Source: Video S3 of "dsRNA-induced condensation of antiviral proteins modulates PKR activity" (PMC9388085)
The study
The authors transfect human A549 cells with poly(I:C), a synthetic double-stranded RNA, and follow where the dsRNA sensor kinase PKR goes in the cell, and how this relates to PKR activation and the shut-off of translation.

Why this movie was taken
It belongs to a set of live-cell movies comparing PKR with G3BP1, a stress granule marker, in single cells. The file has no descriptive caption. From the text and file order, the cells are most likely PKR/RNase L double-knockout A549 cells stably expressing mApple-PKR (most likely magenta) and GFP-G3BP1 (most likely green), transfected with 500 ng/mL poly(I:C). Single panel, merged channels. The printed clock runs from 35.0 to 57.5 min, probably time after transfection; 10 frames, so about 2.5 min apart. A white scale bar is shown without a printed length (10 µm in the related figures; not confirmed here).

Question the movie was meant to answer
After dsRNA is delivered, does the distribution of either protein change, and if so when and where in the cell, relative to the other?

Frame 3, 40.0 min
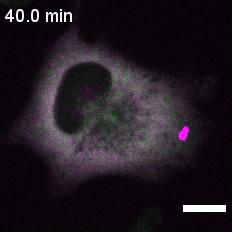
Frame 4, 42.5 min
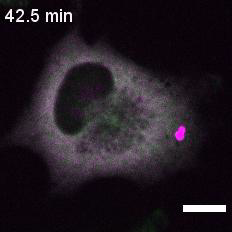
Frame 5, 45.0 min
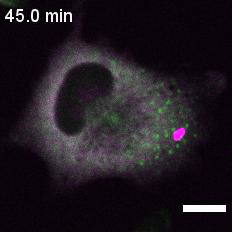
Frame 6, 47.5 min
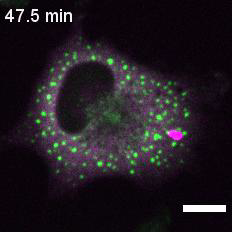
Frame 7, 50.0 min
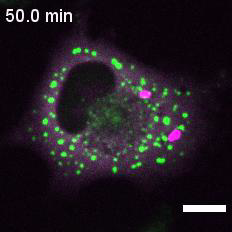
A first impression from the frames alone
Stress granules start in the half of the cell holding the PKR cluster, then fill the cytoplasm within one frame interval. Seen: G3BP1 is smooth at 42.5 min. At 45.0 min fine puncta lie around and inward of the single visible PKR cluster, while the far side of the nucleus is almost clear. By 47.5 min granules ring the nucleus and are larger near the cluster. Established elsewhere: active PKR phosphorylates eIF2α, ribosomes run off, and G3BP1 condenses with the freed mRNA. Inference: the cluster acts as a local source, and a short-lived front of phosphorylated eIF2α, or of active PKR leaving the cluster, crosses the condensation threshold nearby first. The background predicts an order of events but not a spatial wave. Thin peripheral cytoplasm, or a higher local concentration of free mRNA or G3BP1, could also bias the start.

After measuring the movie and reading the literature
Stress granules start beside the PKR cluster
After double-stranded RNA enters this cell, stress granules appear first around the visible cluster of the sensor PKR and fill the rest of the cytoplasm within about 2.5 minutes, a pattern the authors themselves report and plot.

When double-stranded RNA reaches the cytoplasm, the kinase PKR gathers into bright clusters; soon after, stalled messenger RNAs collect with G3BP1 into stress granules. What the movies cannot show comes first: none reports PKR activity, phospho-eIF2alpha or translation, so a travelling signal is inferred, and no movie of granules induced without dsRNA is available as a control.

What is seen is clear. In this cell granules are at the noise floor at 42.5 min. At 45.0 min 18 of 22 lie within 70 px of the cluster; at 47.5 min about a hundred are spread over the cytoplasm. The near bias holds across thresholds (80-94% in the near half). One part of the first reader's account fails: granules at 47.5 min are not larger near the cluster.

Counting all movies opened, 8 of 8 onsets in 7 cells start mostly on the cluster side, with few spots in sm04 and a modest bias in sm01's upper cell. These videos were chosen by the authors, so this is not a frequency. In sm01's lower cell the few weak spots seen when its cluster first appears are not near it; the bias comes a frame later. The best single case is sm07: granules start near one cluster, dissolve, then start near a new cluster and away from the old one. That argues against a fixed sensitive side, in one cell.

The best explanation is that PKR becomes active first at or around the cluster and the effect then spreads. Phospho-PKR in a cluster (Fig. 1F) and diffuse G3BP1 with kinase-dead PKR (Fig. 4H) support it. Against it, granules precede visible clusters in 7% of cells and a third of cluster-bearing cells make none, a binding mutant makes few clusters but as many granule-positive cells by 4 h, and another laboratory finds eIF2alpha excluded from clusters. Several dsRNA entry sites remain possible. Uneven G3BP1 may contribute: it is higher on the cluster side before 5 of 8 onsets and lower before 3. A thin edge alone is unlikely, since edge-band density is higher on the cluster side in 7 of 7 onsets measured.

The finding is already published. The source paper states it, cites Videos S1-S5, plots it in Fig. 5C, and offers the same mechanism and alternative. A small lead remains: spread is fast in sm03 and slow and irregular in sm02, and the old sm07 cluster seems silent. Each rests on one cell.

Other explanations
1. Successive dsRNA entry sites or clusters too small to see: named by the authors, not excluded. A second cluster appears in the same frame as granules in sm05 and one frame after the first in sm01 bottom. In sm03 the second visible cluster comes only after granules fill the cell. About 22%.
2. Local G3BP1 or cytoplasm amount favours that side: not excluded as a contributor. Pre-onset green is higher on the cluster side in 5 of 8 onsets (sm03 60 vs 48, sm01 bottom 27 vs 23, sm07 52 vs 46 and 49 vs 43; sm02 62 vs 55 at 85 min) and lower in 3 of 8 (sm04 57 vs 63, sm05 45 vs 47, sm01 top 27 vs 29). As sole cause about 6%.
3. Thin edge starts first: first spots lie nearer the edge than the cytoplasm in 4 onsets (sm04, sm05, sm01 top, sm07 round 1; 9-11 vs 13-18 px), but within 25 px of the edge spot density is higher on the cluster side in 7 of 7 onsets measured (sm02 failed in this script). As sole cause about 5%.
4. Compression, display or focus: ringing is visible in the green channel but masked, with no excess of spots before onset; about 2%. A single plane may hide other clusters.

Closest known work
PMC9388085 (opened; source): same observation, movie and explanation; only the per-cell numbers for sm03 are added here. So nothing is left as new in the finding.
PMC9086502 (passages opened; Zappa et al.): PKR clusters after poly(I:C) in H4 cells, separate from G3BP1, eIF2alpha excluded, phospho-eIF2alpha at rims, clusters thought to damp signalling; no spatial granule onset in the passages read.
PMC11234502 (passages opened; 2024 review): dRIF role in signalling mostly uncharacterised and disputed; no spatial onset in the passages read.

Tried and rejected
Granule size gradient at 47.5 min: none. Radial front in sm02: not seen. Edge and G3BP1 amount as sole causes: disfavoured, but G3BP1 is higher on the cluster side in 5 of 8 onsets, so my earlier statement that it was excluded was too strong. sm07 at 57.0-58.5 min: 6-10 spots, round-1 remnants or noise, so onset is taken at 60.0 min; 27 remnant spots at 55.5 min lie near the old cluster. A check cluster lists include 4-px colour fringes; later calls use a larger minimum size. The a check script lost the sm02 cluster, which lies outside its cell mask, so sm02 rests on checks. A folder other8 was listed in the sandbox; I did not open or use it.

